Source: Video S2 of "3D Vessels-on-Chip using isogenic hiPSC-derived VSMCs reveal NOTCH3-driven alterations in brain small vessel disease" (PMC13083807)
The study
CADASIL is a hereditary brain small vessel disease caused by NOTCH3 variants. The authors grow human iPSC-derived vascular smooth muscle cells (VSMCs) with iPSC-derived endothelial cells in a fibrin gel inside a microfluidic chip, and compare patient VSMCs with gene-corrected cells from the same patient.

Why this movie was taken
It is the functional calcium test, on day 7 of co-culture. Left panel: NOTCH3-CORR (corrected) VSMCs; right panel: NOTCH3-R182C (patient variant) VSMCs, both from Patient 2. Green is GCaMP6f, a calcium sensor in the VSMCs, brighter when cytosolic calcium rises. Gray is mCherry, marking healthy control endothelial cells, which form the vessel network. Endothelin-1 (ET-I), a vasoactive compound, is perfused; in the paper's traces stimulation is set at 5 s. Confocal imaging; each panel has its own clock, running from 0 to about 4 min 59 s. Each panel has a scale bar, but its small label is hard to read (possibly 70 µm).

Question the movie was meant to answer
How does VSMC calcium behave before and after ET-I, and does it differ between the two genotypes?

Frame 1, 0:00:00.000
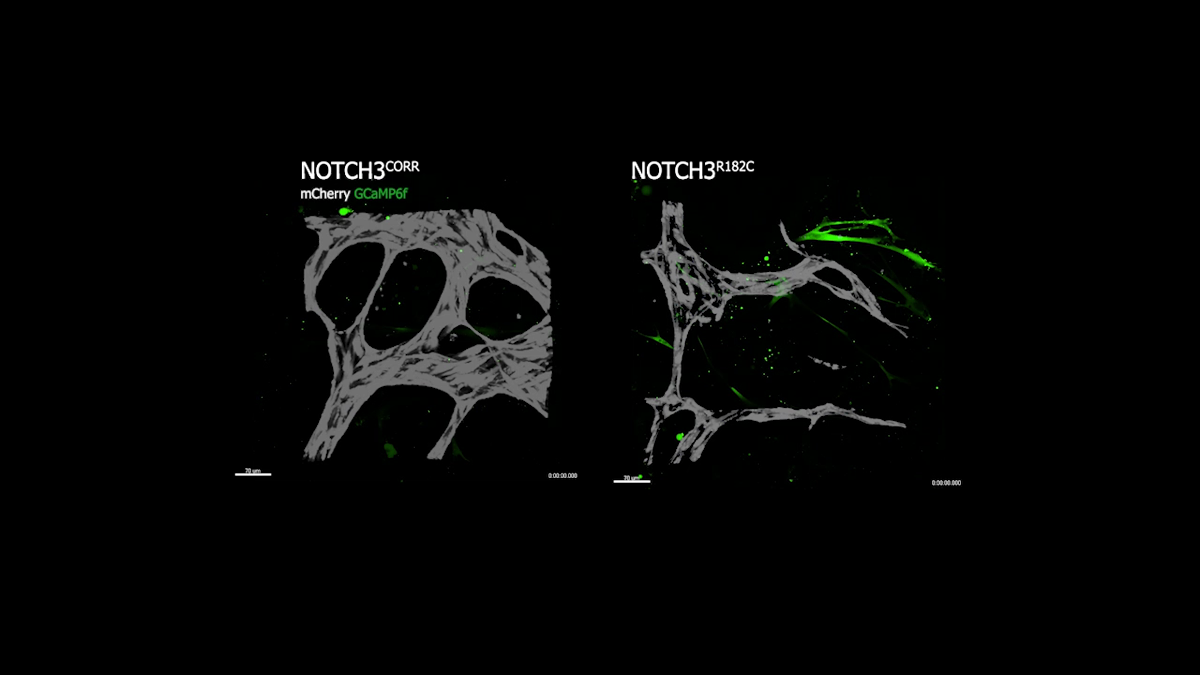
Before endothelin-1 arrives, the two cultures already differ: several NOTCH3-R182C VSMCs carry strong GCaMP6f signal, while the corrected VSMCs are almost dark. The mCherry endothelial cells have assembled into branching vessels in the fibrin. The VSMCs should act as mural cells, lying along these tubes and setting their tone. In native arteries, NOTCH3 on VSMCs receives endothelial ligands and supports their contractile state; CADASIL variants such as R182C leave an unpaired cysteine in its extracellular domain, promoting aggregation.

Endothelin-1 normally acts on Gq-coupled ETA receptors: IP3 releases calcium from the sarcoplasmic reticulum, channels admit more, and calcium-calmodulin activates myosin light-chain kinase, causing contraction. The test is whether each genotype rests at low calcium and then mounts this rise.

In the R182C field, the brightest VSMCs are elongated and branched, lying beside a vessel rather than along it, with dimmer spindle-shaped ones in the gel. This may mean raised resting calcium, but one frame cannot separate that from higher sensor expression or a cell caught mid-transient. Faint corrected cells could be quiescent or simply few. The round bright bodies are probably dying cells or fragments. The R182C endothelial network is also thinner and sparser, although its cells are healthy controls; one field cannot attribute that to the VSMCs.

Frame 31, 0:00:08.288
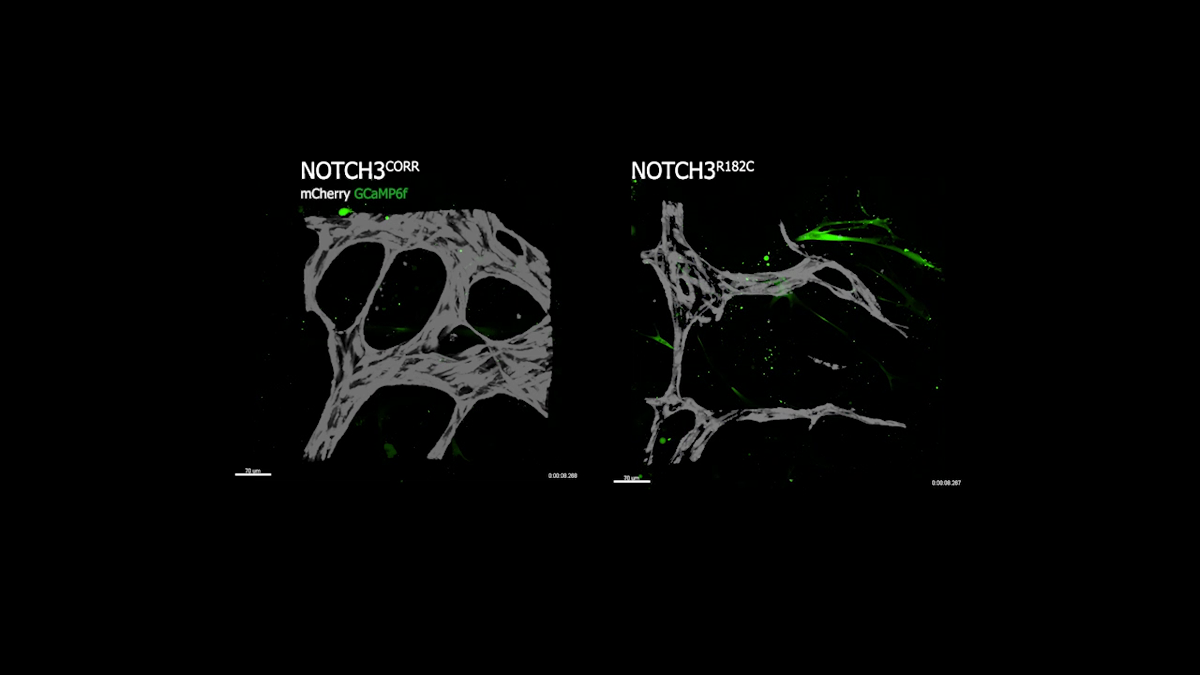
The VSMCs have not yet mounted a calcium rise to endothelin-1, although the clock is about 3 s past the nominal stimulation. The peptide must still reach them by flow and diffusion through fibrin, and Gq–IP3 signalling adds its own delay, so this is too early to call a failed response.

The R182C VSMCs hold a steady GCaMP6f level for most of these 8 s, so their raised starting signal is a stable resting state and not a transient already in decline. They look dimmer now, but the whole R182C field dims at once over the last half second, debris included, as it did more briefly near 3 s. That is a jolt of the focus and not calcium clearance. The corrected VSMCs stay faint and steady.

A round body near the lower R182C vessels is displaced at about the same time, which suits loose debris or a detached cell and a disturbance in the chip, perhaps the perfusion. The mCherry network stays exactly fixed throughout, even while corrected-chip specks shift slightly. It appears to be a still reference image, so it cannot report constriction.

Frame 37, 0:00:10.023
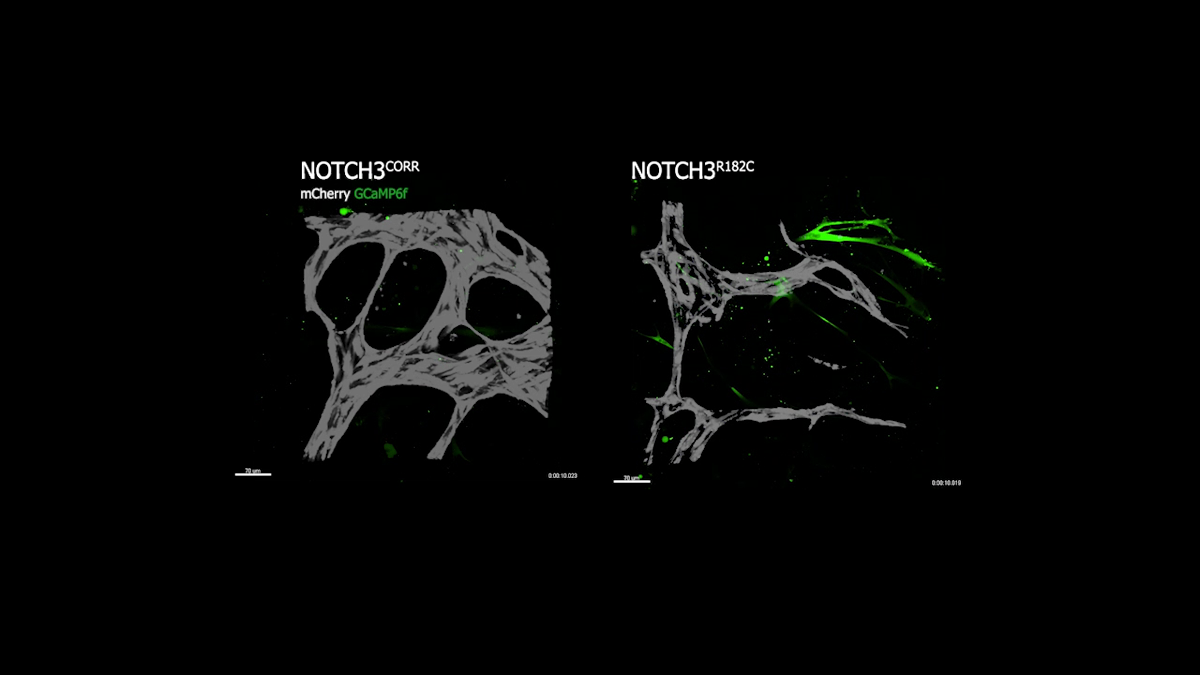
The first R182C VSMCs have begun a calcium rise, about 4–5 s after nominal stimulation. In the long branched cell, GCaMP6f climbs from about 9 s around the body, past its pre-jolt level. By 9.5–10 s the cell whose arms reach onto the neighbouring vessel follows, together with its thin process. A cell on the upper vessel cluster is just starting.

Onsets within about a second in separated cells suit endothelin-1 arriving through the fibrin, with ETA–Gq–IP3 signalling probably releasing stored calcium. A spontaneous oscillation would more likely start in one cell. The rise is local as well as selective: the long cell's far process and the spindle-shaped cells in the gel have only regained the level they held before the focus jolt, so they have not responded yet.

The corrected VSMCs stay faint and show no comparable rise. Peptide may reach that chip later, so this is not yet a genotype difference in responsiveness. No VSMC visibly shortens, as expected if calcium must first activate myosin light-chain kinase.

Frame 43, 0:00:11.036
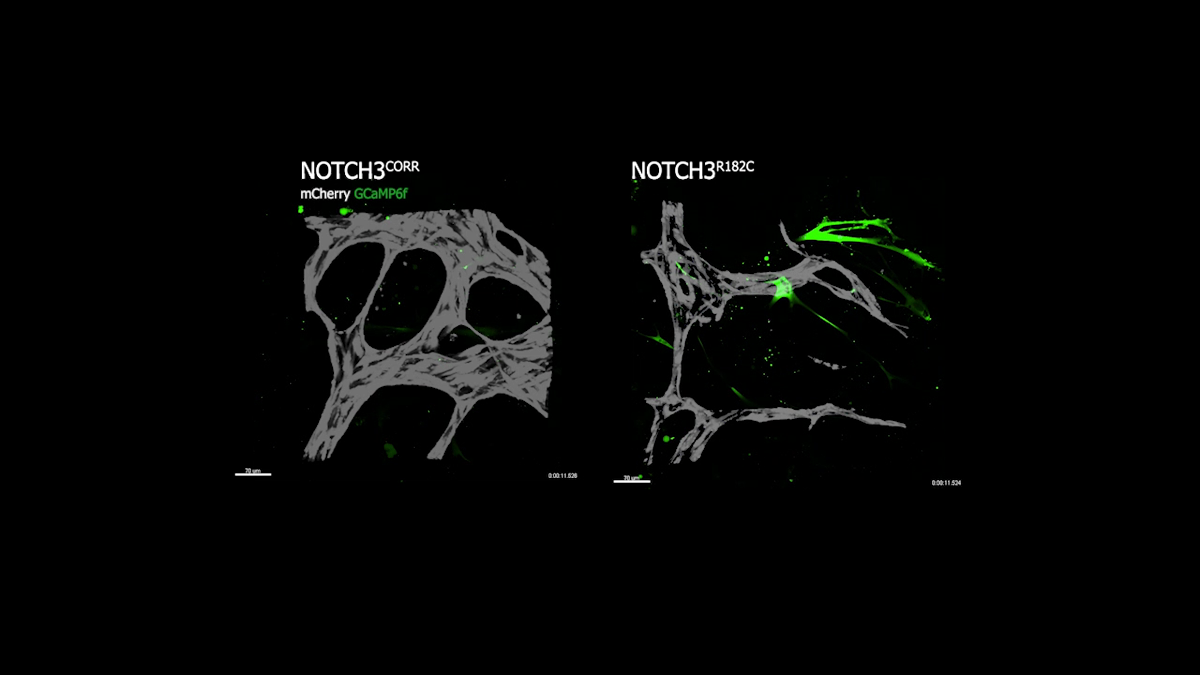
The R182C VSMC astride the vessel now mounts the strongest calcium rise in this field. Over about 1.5 s (the printed clock reads about 11.5 s), its GCaMP6f signal climbs from faint to intense, most steeply between about 10 and 11 s. Its arms and the near part of the thin process running into the gel brighten too, so calcium rises beyond the cell body. This speed fits IP3-driven store release, probably amplified by further release or calcium entry.

The long branched cell gains signal around its body and then along the near part of its process, while its far end stays unchanged, as if release were spreading outward from the body. A small VSMC part on the vessel loop and a cell on the upper vessel cluster also rise, and the broad spindle-shaped cell beyond the loop edges up.

The corrected culture gives its first signs of response. A compact body just beyond the network's edge jumps to bright at 10.5–11 s, and faint spots appear on the endothelial junction near 11 s. The former may be a rounded cell or a cell end; the latter could be the start of a VSMC's rise. If so, the corrected cells lag by only 1–2 s.

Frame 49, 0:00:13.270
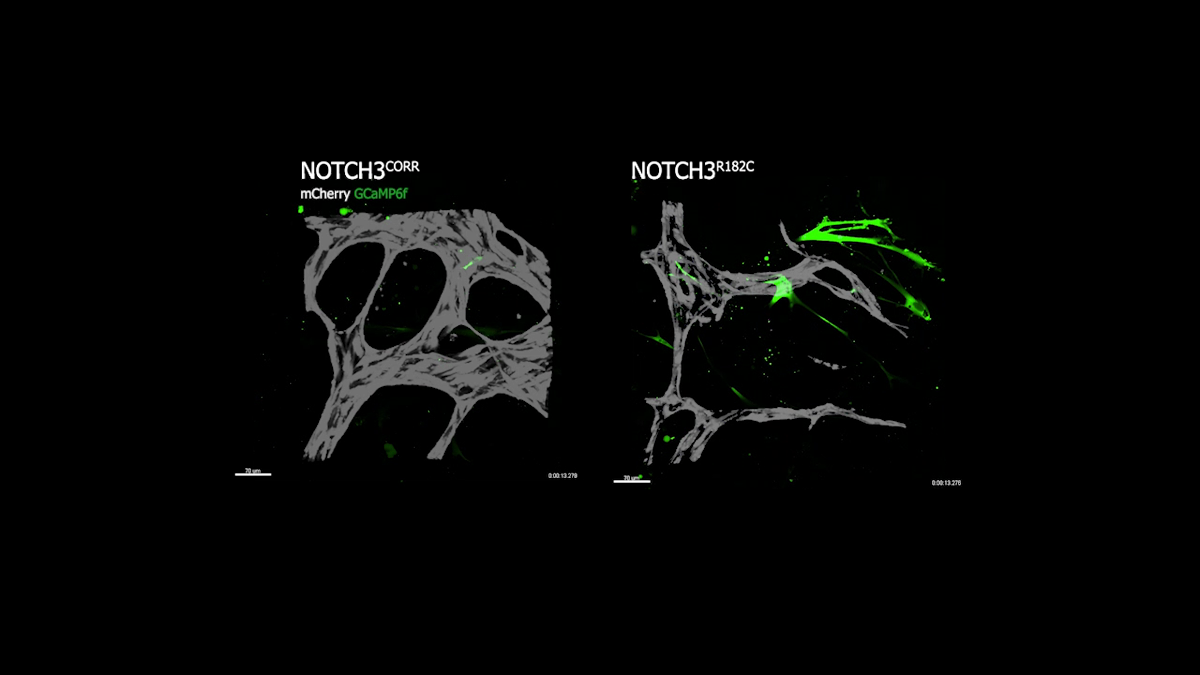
The calcium response is now passing through R182C VSMCs one after another. The broad spindle-shaped cell beyond the vessel loop edges up, then climbs steeply by about 13.3 s. The rise starts at the cell's blunt tip and sweeps through the body, leaving a darker oval that is probably the nucleus, while the long tapering process is still dim. The body fires about 2 s after the cell astride the vessel, which stays high. In the long branched cell the rise moves along the process beyond the already bright body.

This stagger suits each cell crossing its own IP3 threshold as local endothelin-1 builds up, though spontaneous oscillation remains possible. Spread within a cell is what regenerative IP3-receptor release produces; endothelin-1 drives such waves of store depletion in cultured rat VSMCs (PMC3567057). Cells on the upper vessel cluster also brighten.

A corrected VSMC is now clearly responding. Spots on its endothelial junction become a slender streak along the vessel between about 12 and 13.3 s, so corrected cells can also raise calcium. The gel-spanning cell there has not yet moved from its low resting level.

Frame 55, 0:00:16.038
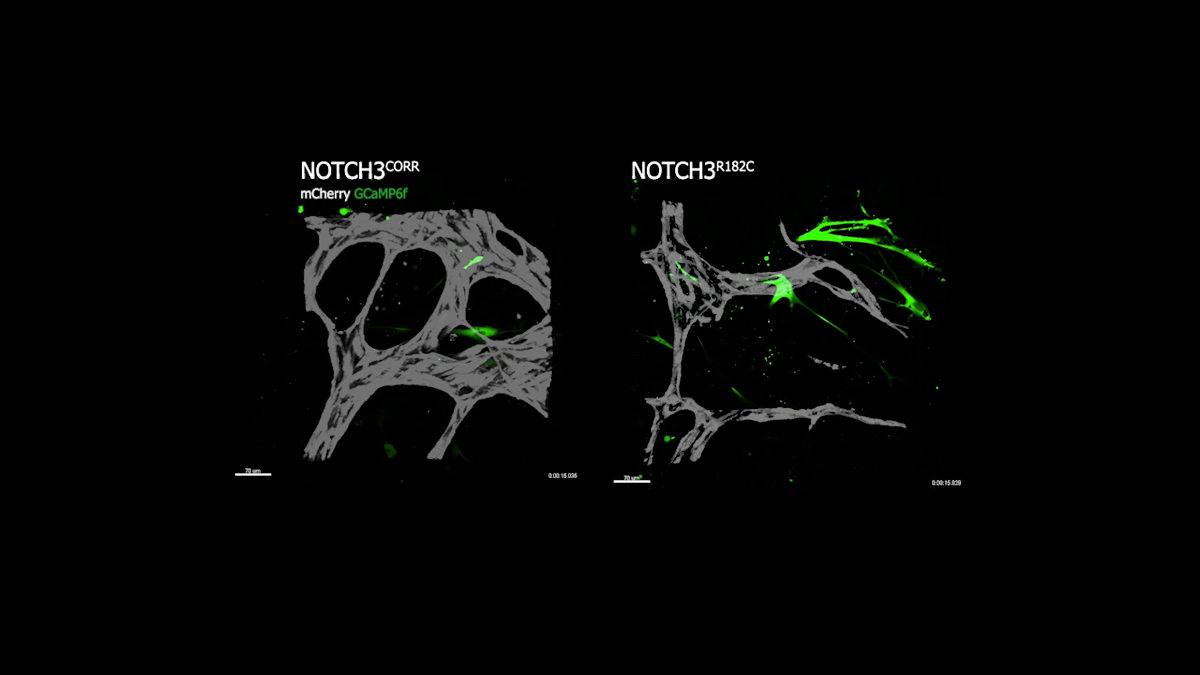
The corrected VSMCs now join the calcium response, cell by cell. The slender VSMC on the endothelial junction, rising since about 11 s, fills in within about a second and then stays high. A broad spindle-shaped VSMC in the gel, crossing a thin vessel branch, starts near 14 s, slowly at first and then steeply, reaching strong GCaMP6f signal by about 15 s on the printed clock. A neighbour partly hidden by the lower vessel and a thin process in the adjacent mesh opening are only starting to rise.

The corrected response is therefore neither small nor confined to one cell. The spindle-shaped cell was present at low signal, so its several-fold rise suggests low resting calcium with intact endothelin-1 signalling, probably IP3-driven store release. Corrected cells begin about 2–5 s after the first R182C cells, which may simply reflect later peptide arrival in that chip.

In the R182C culture, the cell astride the vessel holds its high signal. The rises in the long branched cell and in the spindle-shaped cell beyond the loop are still travelling outward into their processes, so calcium release is spreading within cells that have already fired.

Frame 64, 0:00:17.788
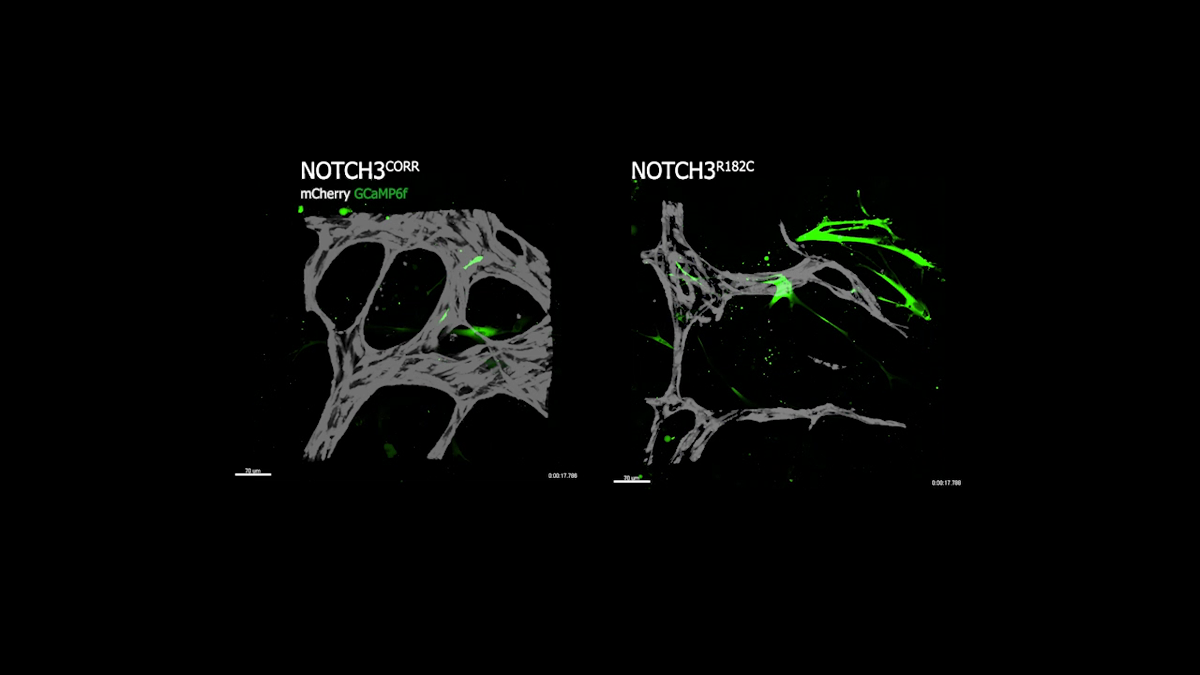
The calcium rise in the broad R182C spindle-shaped cell now travels out along its tapering process. GCaMP6f brightens first in the body, then in the near process, and reaches the far process by about 16.5–17 s, so this is the first response spreading and not a second firing. The front covers most of the process in about 3 s, a pace that fits regenerative IP3-receptor release. The long branched cell does the same at larger scale: its far process lights up from the inner side and from its outer end, and the two rises meet near 17 s. The cell astride the vessel stays high.

In the corrected culture, recruitment continues. A slender VSMC lying on the vessel between two mesh openings brightens from about 15 to 17 s, while earlier responders remain high. The thin process in the adjacent mesh opening and another thin process outside the network also rise. For one instant near 16 s both look far brighter while other cells and debris dim, which is a focus jolt and not a transient; the smaller, real rise remains afterwards.

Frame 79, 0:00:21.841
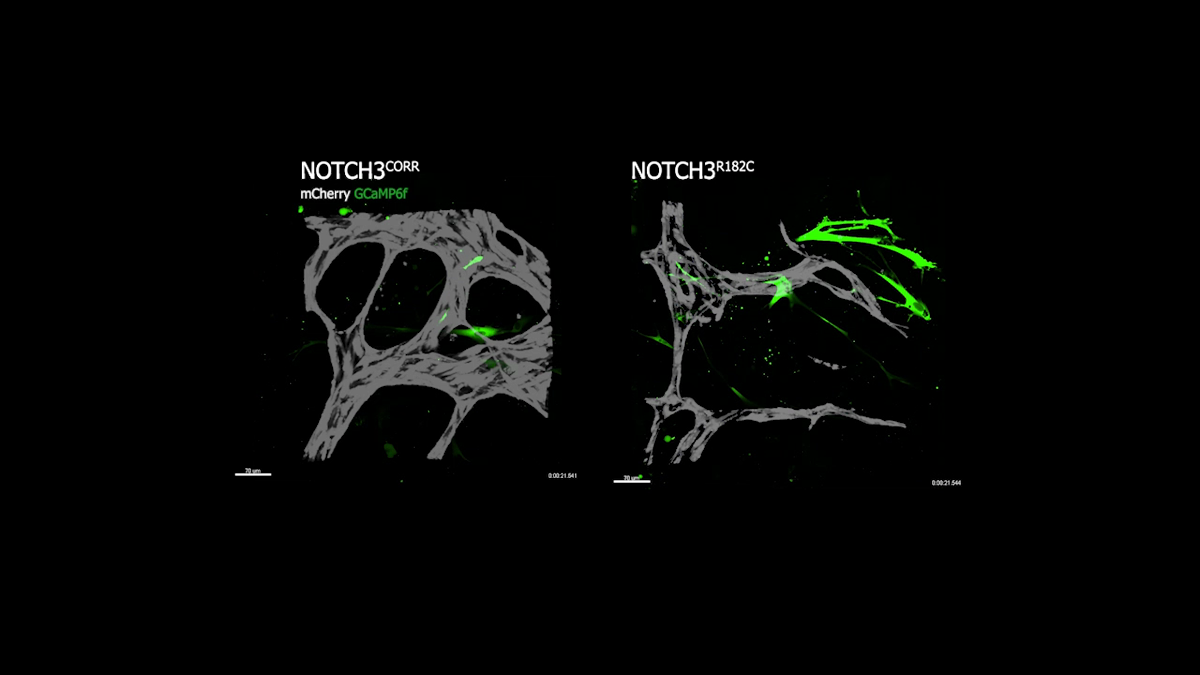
The calcium response shifts from recruitment towards a mixed phase, with cells filling, holding and starting to recover at the same time (the printed clock reads about 21.5 s). The long branched R182C cell completes its rise: GCaMP6f in its far process climbs to saturation by about 20 s, roughly 10 s after its body began. The broad spindle-shaped cell keeps high signal in body and processes. Its blunt tip has begun to draw in towards the process by a few micrometres, which may be a first sign of actomyosin shortening.

The body of the cell astride the vessel starts to ease from about 18–19 s, though its lower arm still climbs. A thin branched process farther out in the gel and the slender cell near the lower vessel are only now edging up.

The corrected gel-spanning cell peaks and the junction cell holds, but the slender cell between the openings and the compact body at the network's edge are already fading. Known ETA signalling often follows store release with calcium entry, which probably sustains the cells that hold; near-saturated display could hide oscillations in the brightest.

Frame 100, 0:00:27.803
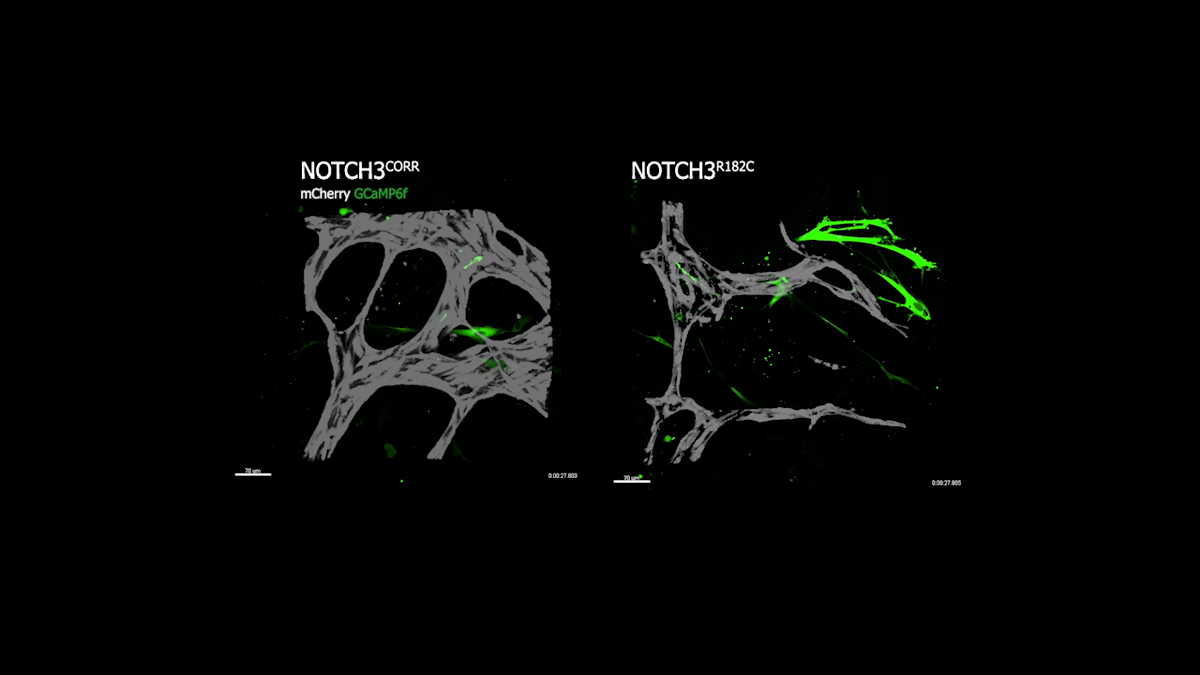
The calcium response now splits between recovery and persistence. The R182C VSMC astride the vessel, which had the steepest rise, recovers clearly: its GCaMP6f signal falls progressively in the body, then in the lower arm from about 24 s, while its thin process fades more modestly. This gradual fall suits SERCA and plasma-membrane export overtaking release and entry, perhaps as IP3 falls. A process crossing the upper vessel cluster and the small part on the vessel loop fade too. The long branched cell and the spindle-shaped cell beyond the vessel loop stay intense, so bleaching alone is unlikely, though display saturation could hide a decline in them. A branched thin process farther out in the gel is still rising, a late responder.

In the corrected culture, the slender VSMCs on the vessels also fade and the compact body at the network's edge nearly returns to rest. A horizontal process in the mesh opening beside the gel-spanning cell instead brightens over several seconds from about 23 s. This may be a renewed calcium rise in that cell's extension or a late response in a neighbour hidden by the vessel. Recovery and activation therefore overlap in both genotypes.

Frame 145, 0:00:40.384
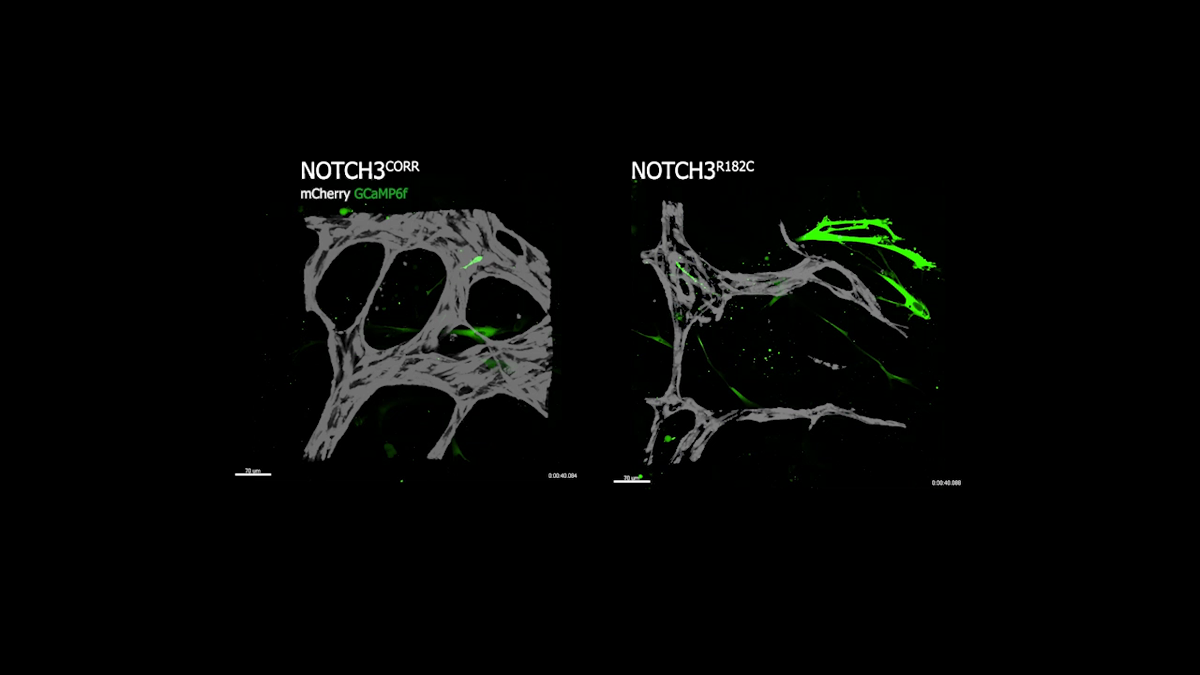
The R182C VSMC astride the vessel has now completed its recovery. Its GCaMP6f signal falls fastest before about 31 s, then tails off in the body to below its starting level, as expected if SERCA and plasma-membrane export clear calcium at a rate that slows as the level drops. The branched process farther out in the gel peaks near 33 s and then declines. The long branched cell and the spindle-shaped cell beyond the vessel loop remain intense, so recovery is cell-specific. They may have persistent calcium entry or weak clearance, but the long cell was already bright before stimulation, so high sensor expression could contribute. The spindle-shaped cell's tip keeps drawing in slowly.

In the corrected culture, the slender VSMC on the endothelial junction dims until about 34 s, then brightens again by 40 s. Its fade was therefore not final recovery: refilled stores may be releasing calcium again, as in an oscillation. The thin process in the neighbouring mesh opening rises again at 34–38 s, and a faint cell beside the lower branch brightens from about 37 s. The gel-spanning cell loses about a quarter of its signal and the slender cell between the openings disappears.

